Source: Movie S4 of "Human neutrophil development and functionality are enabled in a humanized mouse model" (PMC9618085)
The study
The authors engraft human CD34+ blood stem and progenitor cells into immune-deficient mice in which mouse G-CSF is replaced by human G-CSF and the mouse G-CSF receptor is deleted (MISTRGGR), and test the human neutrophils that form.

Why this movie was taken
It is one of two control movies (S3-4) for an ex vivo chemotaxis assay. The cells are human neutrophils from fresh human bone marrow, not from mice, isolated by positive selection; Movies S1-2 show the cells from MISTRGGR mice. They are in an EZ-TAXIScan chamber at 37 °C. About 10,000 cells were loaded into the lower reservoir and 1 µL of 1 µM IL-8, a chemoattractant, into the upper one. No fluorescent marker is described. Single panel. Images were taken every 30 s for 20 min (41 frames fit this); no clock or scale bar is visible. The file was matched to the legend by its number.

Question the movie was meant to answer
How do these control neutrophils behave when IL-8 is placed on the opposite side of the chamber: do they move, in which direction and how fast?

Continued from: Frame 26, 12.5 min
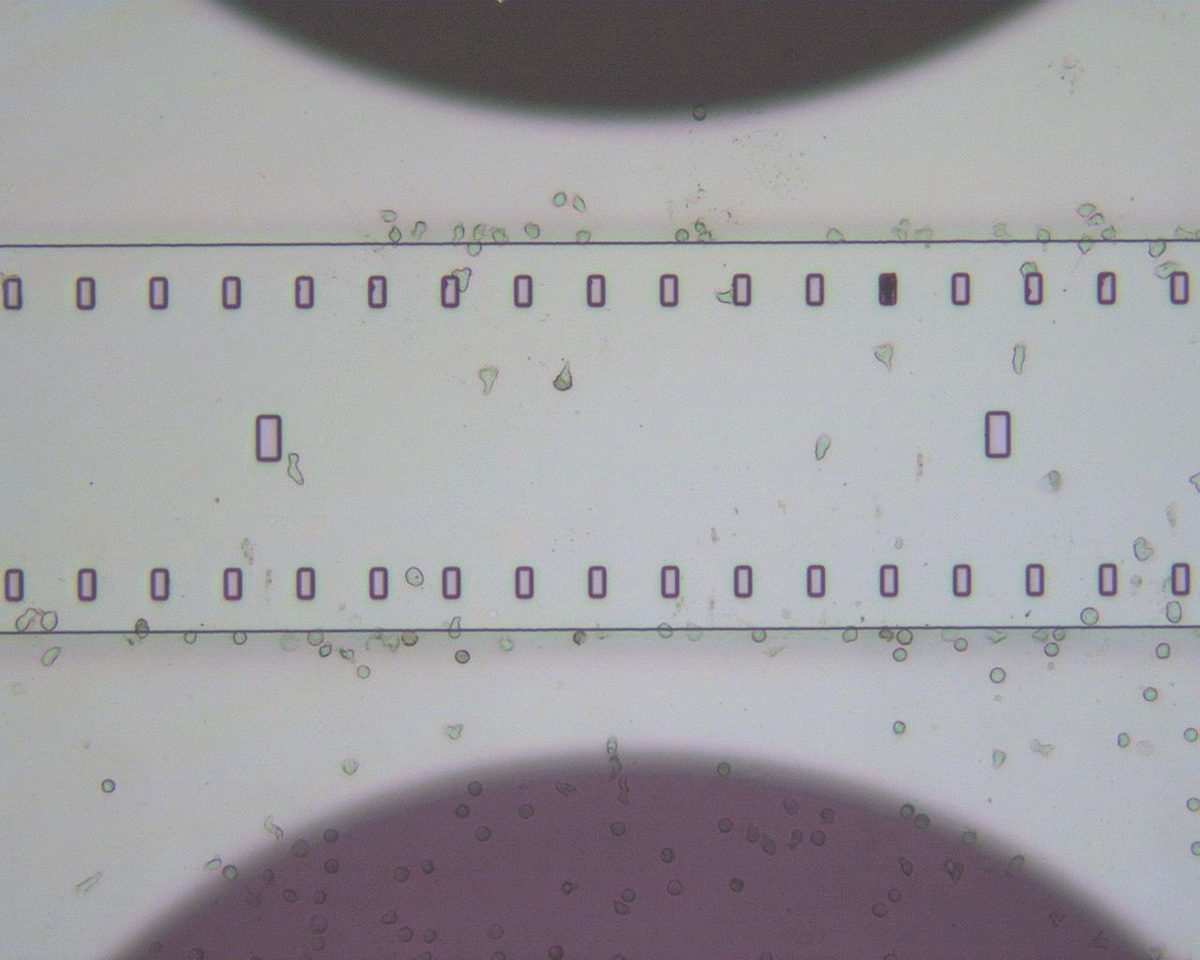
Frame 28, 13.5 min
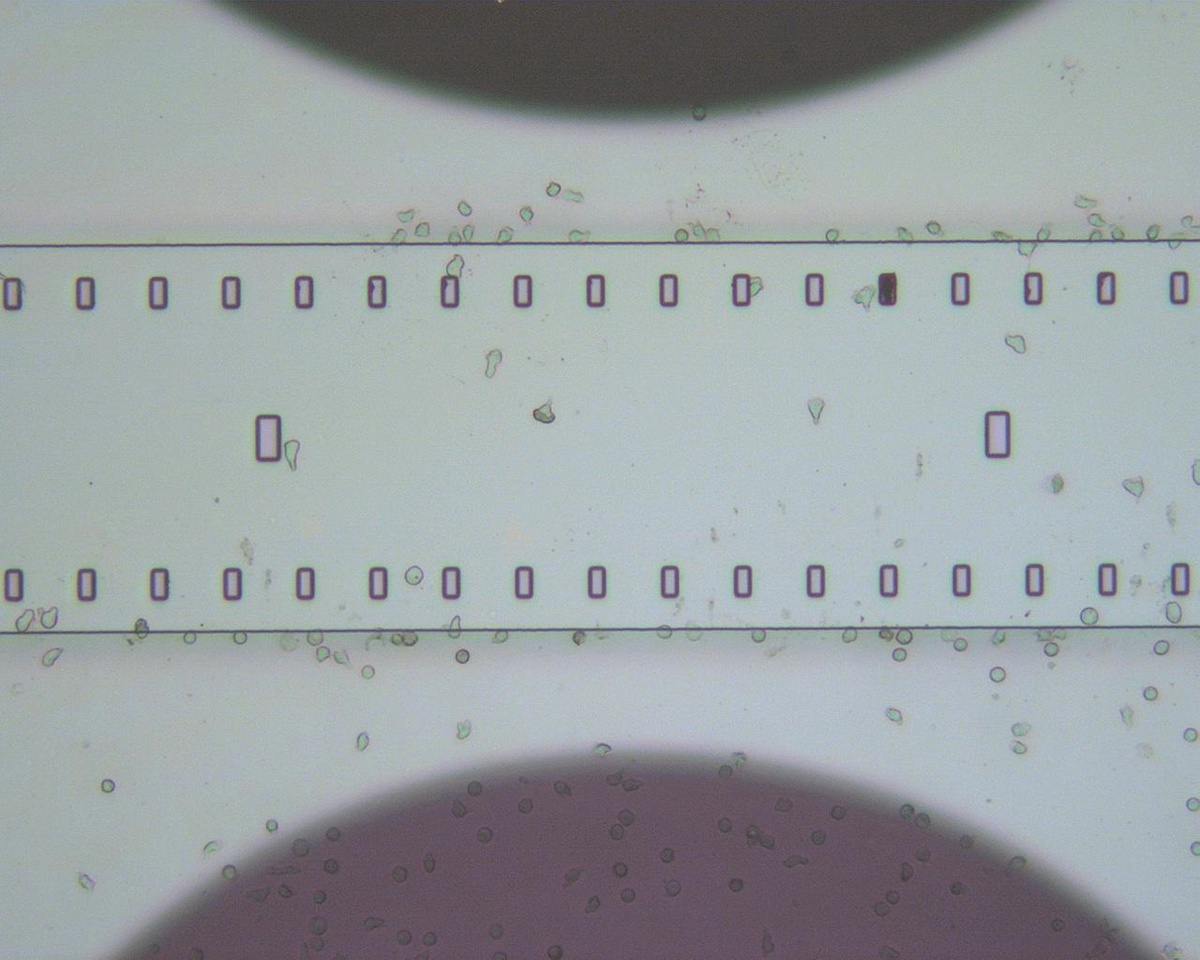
The neutrophils still on the terrace keep finishing the climb. The recruit that had just cleared the first posts gained about 42 µm in this minute, so late starters still read the gradient and crawl at full speed. Another climber made about 40 µm, up to a far post, and a cell in mid-terrace rose about 25 µm at an even pace. Others gained only about 9 to 11 µm. One of these climbed, then swung crosswise and stalled, probably while relocating its actin front.

Obstacles can be bypassed: a cell beside a far post slipped around its lower end to the other side, spending most of its movement sideways.

The lingering cell retreated another 23 µm or so, with its narrow end still toward IL-8, so reversed polarity persists.

Behind the starting edge, a round cell became oval and shifted about 8 µm toward IL-8, and two others moved farther that way. This may reflect IL-8 spreading there or random crawling. New round cells have appeared inside the starting well where only a blurred shadow lay half a minute before, so neutrophils are still settling out of suspension and the pool of potential recruits is being topped up. Many edge cells stay still, and no new recruit has cleared the first posts.

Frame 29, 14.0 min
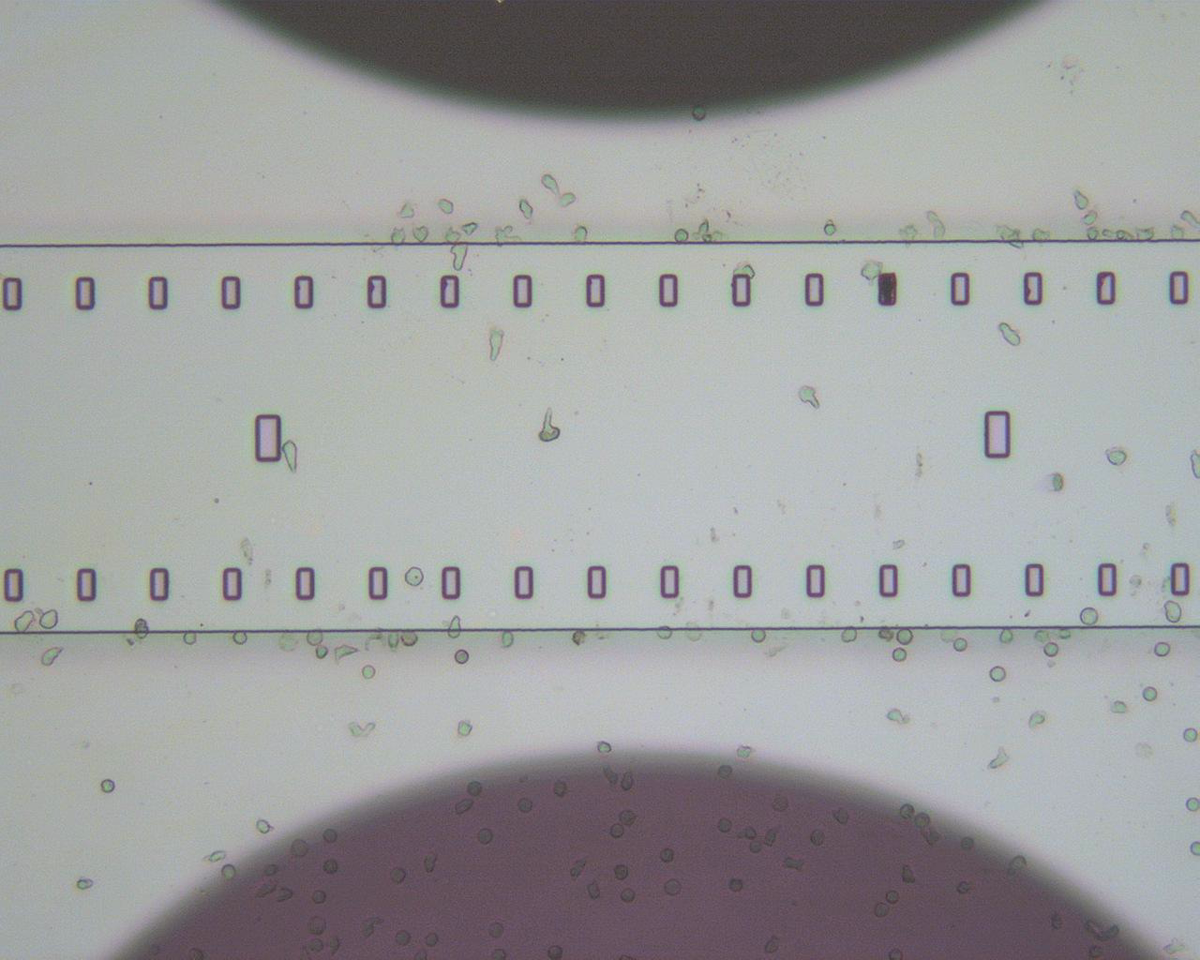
The neutrophils still on the terrace continue to finish the climb, mostly by small, uneven steps. The latest recruit, wedge-shaped half a minute ago, gained about 20 µm while veering sideways and becoming compact. The other open-terrace climbers gained roughly 7 to 13 µm, while one dark cell and another beside a mid-terrace post hardly moved. At the far posts, two cells worked upward alongside their posts, and a third is stretched across the IL-8 edge.

The lingering cell's body retreated about another 12 µm, and its tail toward IL-8 is now longer and thinner. Its reversed front is probably still pulling while adhesion delays uropod release.

Behind the starting edge, two neighbouring neutrophils moved apart, one slightly toward IL-8 and the other away, each by roughly 15 µm. Opposite moves by neighbours show that any IL-8 guidance there is too weak to steer every cell, though one pair cannot rule out a weak bias. No new recruit cleared the first posts, and most edge cells stayed round and still.

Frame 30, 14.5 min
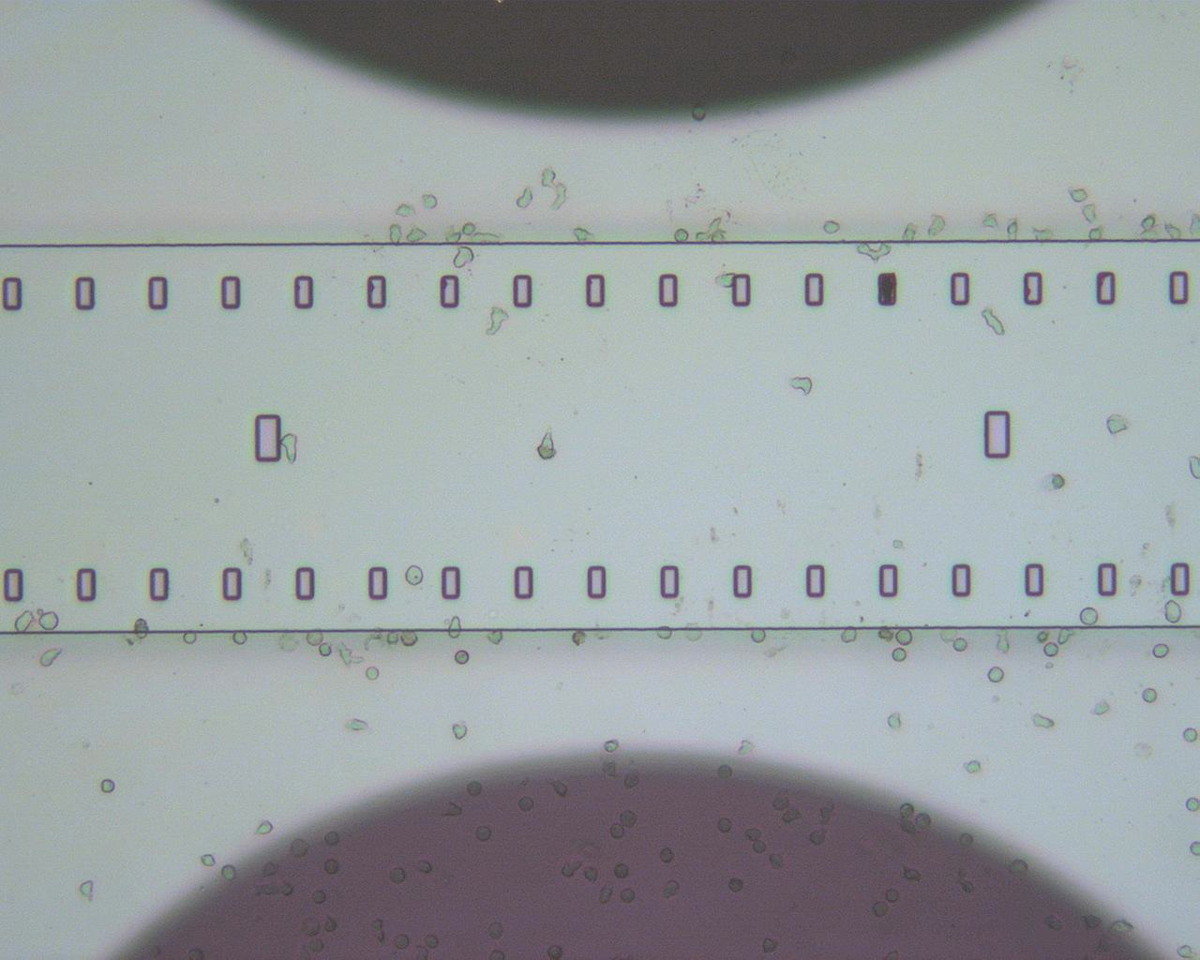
The reversed cell is now completing a rear release. Its body moved about 10 µm further from IL-8, while the tip of its long tail caught up by roughly 20 µm, so the tail is much shorter. This fits myosin contraction finally freeing the adherent uropod while the reversed front keeps pulling.

The remaining climbers still differ. The latest recruit, now beside a mid-terrace post, gained about 22 µm, while a climber nearer the far posts branched at its front yet gained about 17 µm. Others managed only 5 to 9 µm, including one that swung crosswise and one that veered sideways, and a compact dark cell stayed put.

At the far posts, one cell climbed about 14 µm and flattened along the IL-8 edge, but another slid around its post and lost a little height. The cell stretched across the edge drew back into a compact shape just inside it, so crossing there can be hesitant.

Behind the starting edge, cells moved sideways or rounded up, again without consistent guidance, and no new recruit entered.

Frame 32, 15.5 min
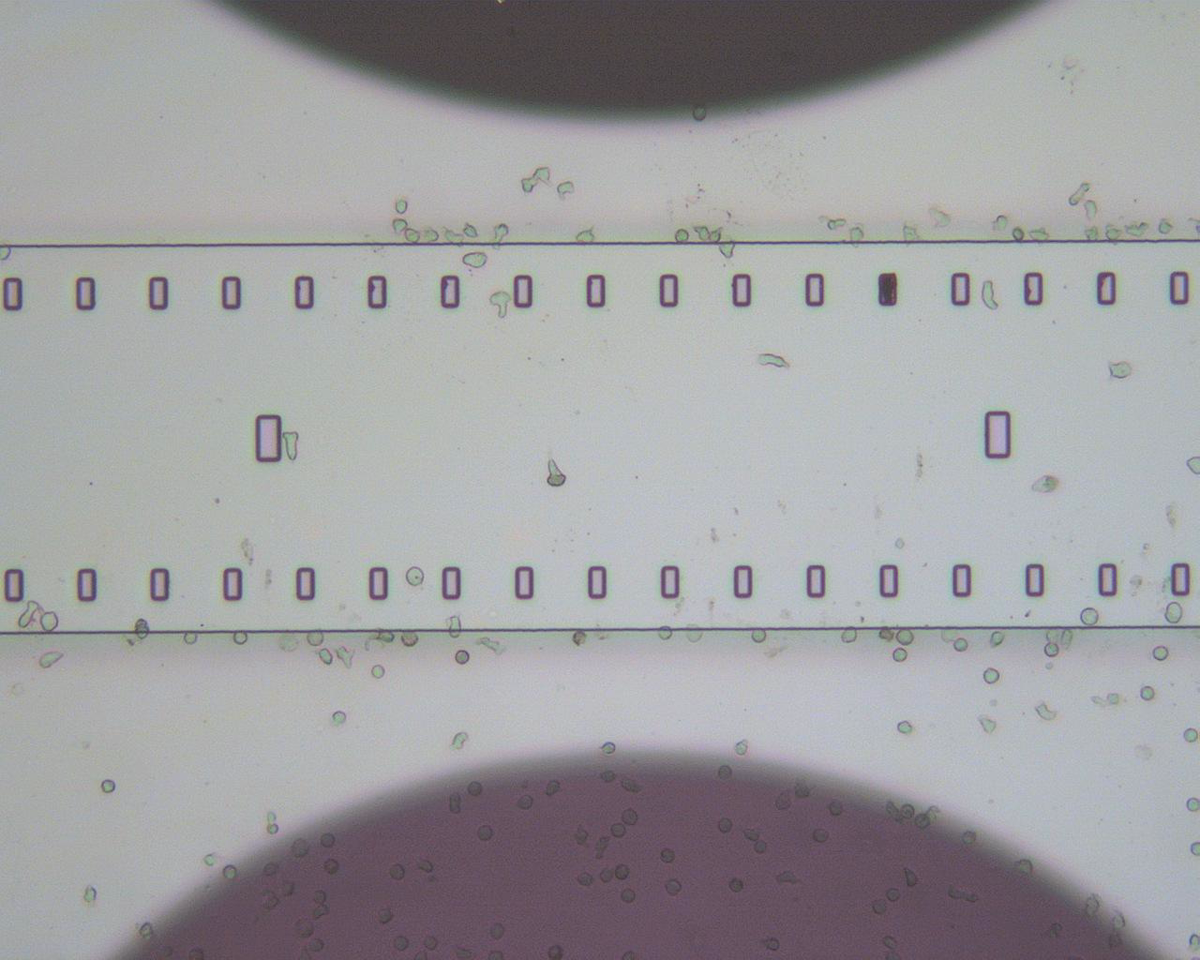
The climb is nearing its end, with a few stragglers crossing or still correcting their steering. The neutrophil flattened along the IL-8 edge has now crossed and become compact just beyond it, and the cell that had slid around its post recovered about 21 µm to reach the edge. The formerly stretched cell still hesitates just inside it, moving mostly sideways.

On the open terrace, one cell gained about 36 µm, while another gained about 17 µm but veered at least as far sideways and now lies crosswise, so its front has probably shifted laterally. The compact dark cell spread out without climbing, and the one beside the mid-terrace post stayed put.

The reversed cell retreated another 19 µm or so at an even pace, its short tail still toward IL-8.

Behind the starting edge, one cell moved about 28 µm toward IL-8 while others shifted slightly in mixed directions, so guidance there remains unproven. At the edge, an already irregular cell lengthened, but no recruit cleared the first posts.

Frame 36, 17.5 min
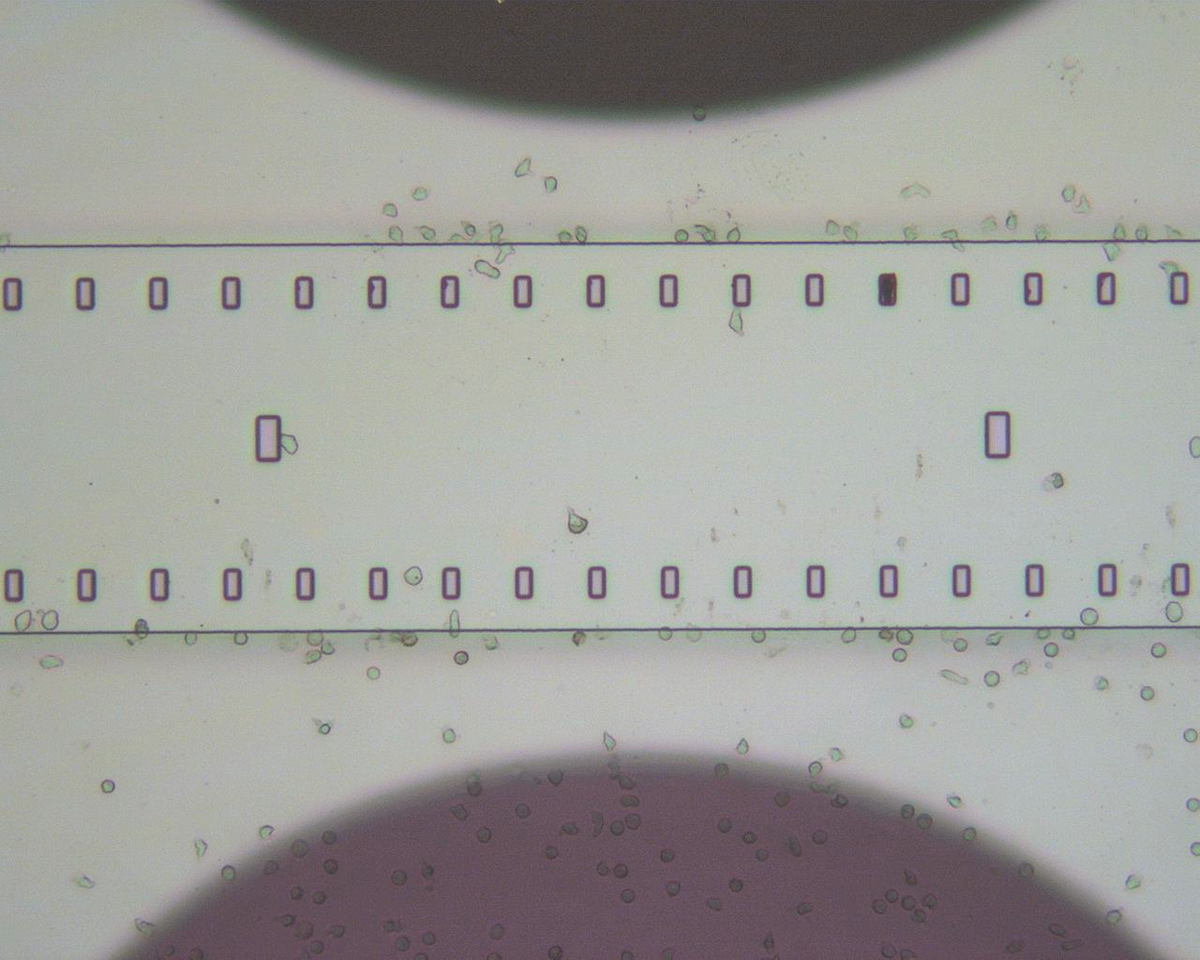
The terrace has nearly emptied as the last neutrophils correct their course and finish. The cell lying crosswise slid about 22 µm sideways for a minute without climbing, then aligned with the gradient and gained about 25 µm to reach the far posts, as expected if Gi signalling rebuilt its actin front on the IL-8 side. Another cell slipped around its far post and crossed the IL-8 edge. The hesitating cell met a newcomer just inside that edge, and one of the pair now stretches across it.

The reversed cell retreated about 30 µm more, but advanced only about 2 µm in the last half-minute and is now compact with a short tail. It may be stalling or merely releasing its rear.

The cell beside the mid-terrace post rounded up, and a dark one became compact, neither climbing. Behind the starting edge, one cell probably moved about 37 µm toward IL-8 while a neighbour stayed put, so responsiveness differs. No recruit cleared the first posts.

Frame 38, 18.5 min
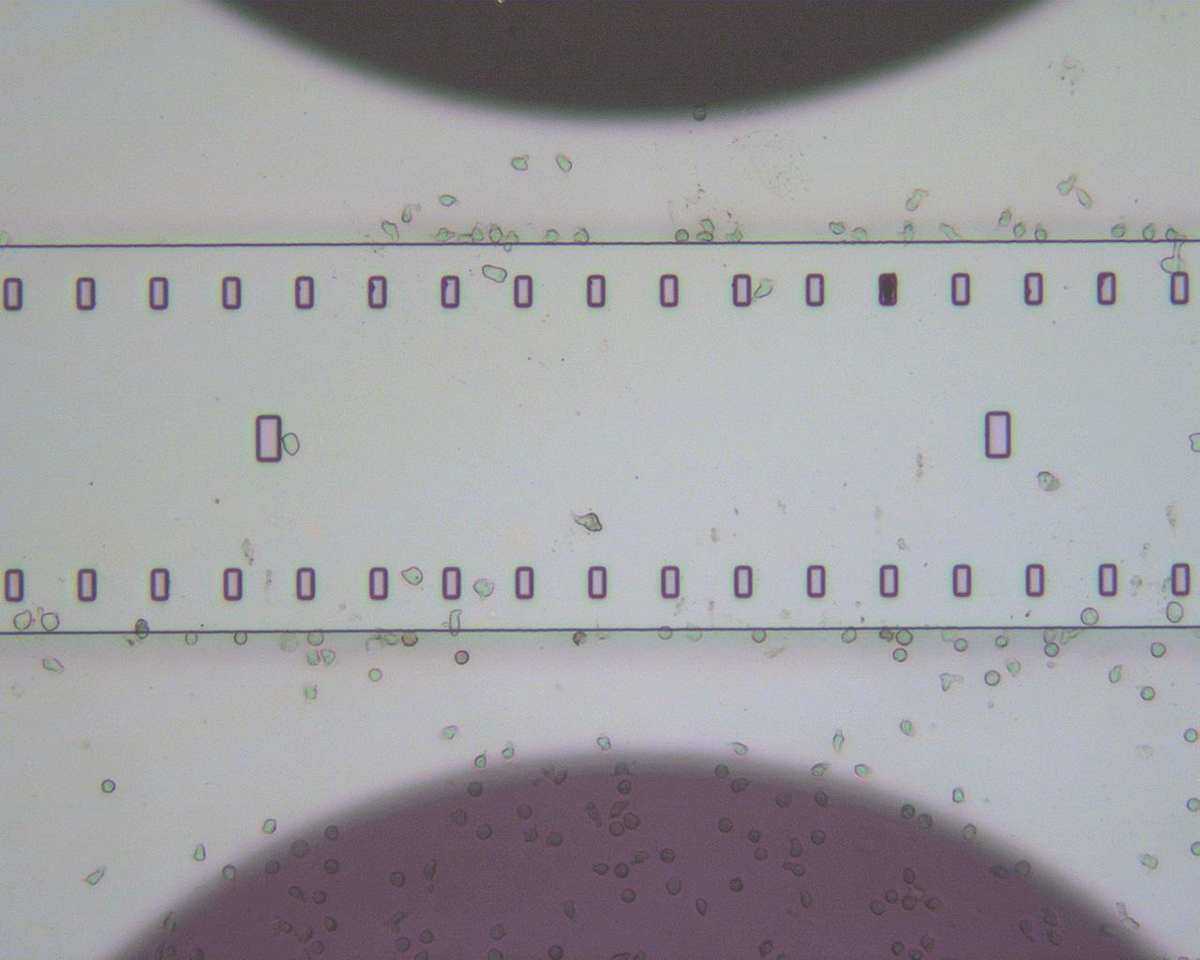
Recruitment has not quite ended: one more neutrophil flattened at the starting edge, entered the gap and climbed about 37 µm to the first posts in this minute. The IL-8 gradient therefore probably still guides cells after 18 minutes, and the round cells left behind more likely lack responsiveness than a cue.

The last climbers are finishing. One slipped around a far post, gaining about 22 µm and nearly as much sideways. Of the pair at the IL-8 edge, one crossed while the other stayed just inside, lying crosswise. Farther along, a cell is stretched across the edge, probably after sliding along it.

The reversed cell has stopped retreating: it turned and shifted about 7 µm sideways, its narrow end now lateral. Its front has probably moved to its side, so the reversed polarity was long-lived but not fixed. The other two stragglers did not climb.

Behind the edge, one cell moved about 23 µm toward IL-8, while others reshaped in place.

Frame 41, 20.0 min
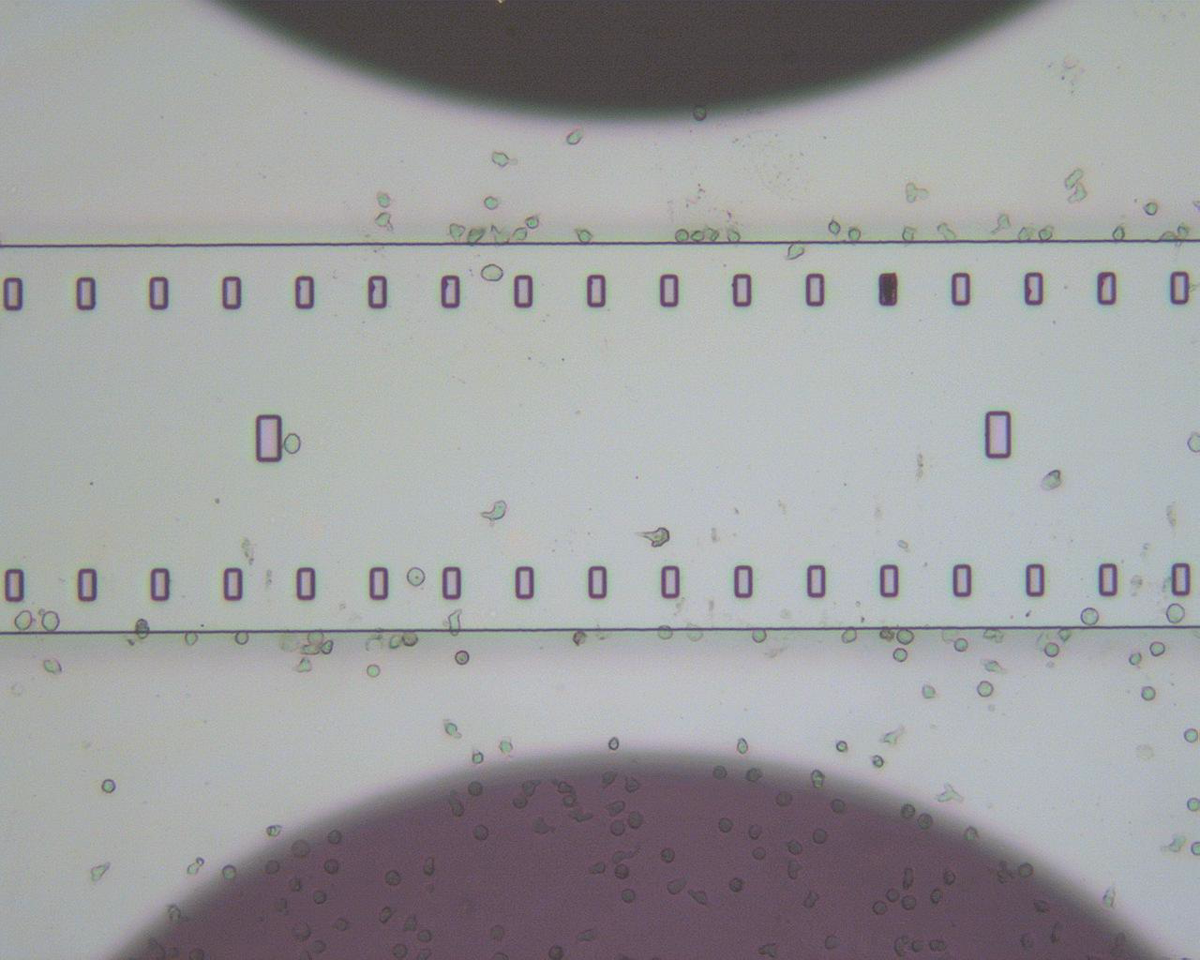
The control neutrophils end the movie with guidance still working: the latest recruit climbed another 51 µm or so in 1.5 minutes, at an even 34 µm/min. That matches the early leaders, so a usable IL-8 gradient probably persists. The far-post straggler gained about 25 µm while veering sideways to just inside the IL-8 edge, and the cell stretched across that edge has crossed. Roughly thirty migrants now lie beyond it, mostly close by.

The reversed cell crawled about 48 µm sideways but only 10 µm further from IL-8, its tail trailing behind. Its motor works while its path no longer follows the gradient. In microfluidic mazes, human neutrophils given IL-8 often explore in many directions instead of climbing (PMC5789854), so this may be an extreme of a normal response and not a defect.

Cells beside the mid-terrace and first posts stay round and still, and no new recruit entered. Behind the edge, several irregular cells now stand just outside the well's rim on the terrace side. The visible part of the well holds about twice the neutrophils it did at the start, so supply is not what limits recruitment. For the assay, responsive cells climb toward IL-8 mostly at 20 to 38 µm/min, while a sizeable fraction never does.

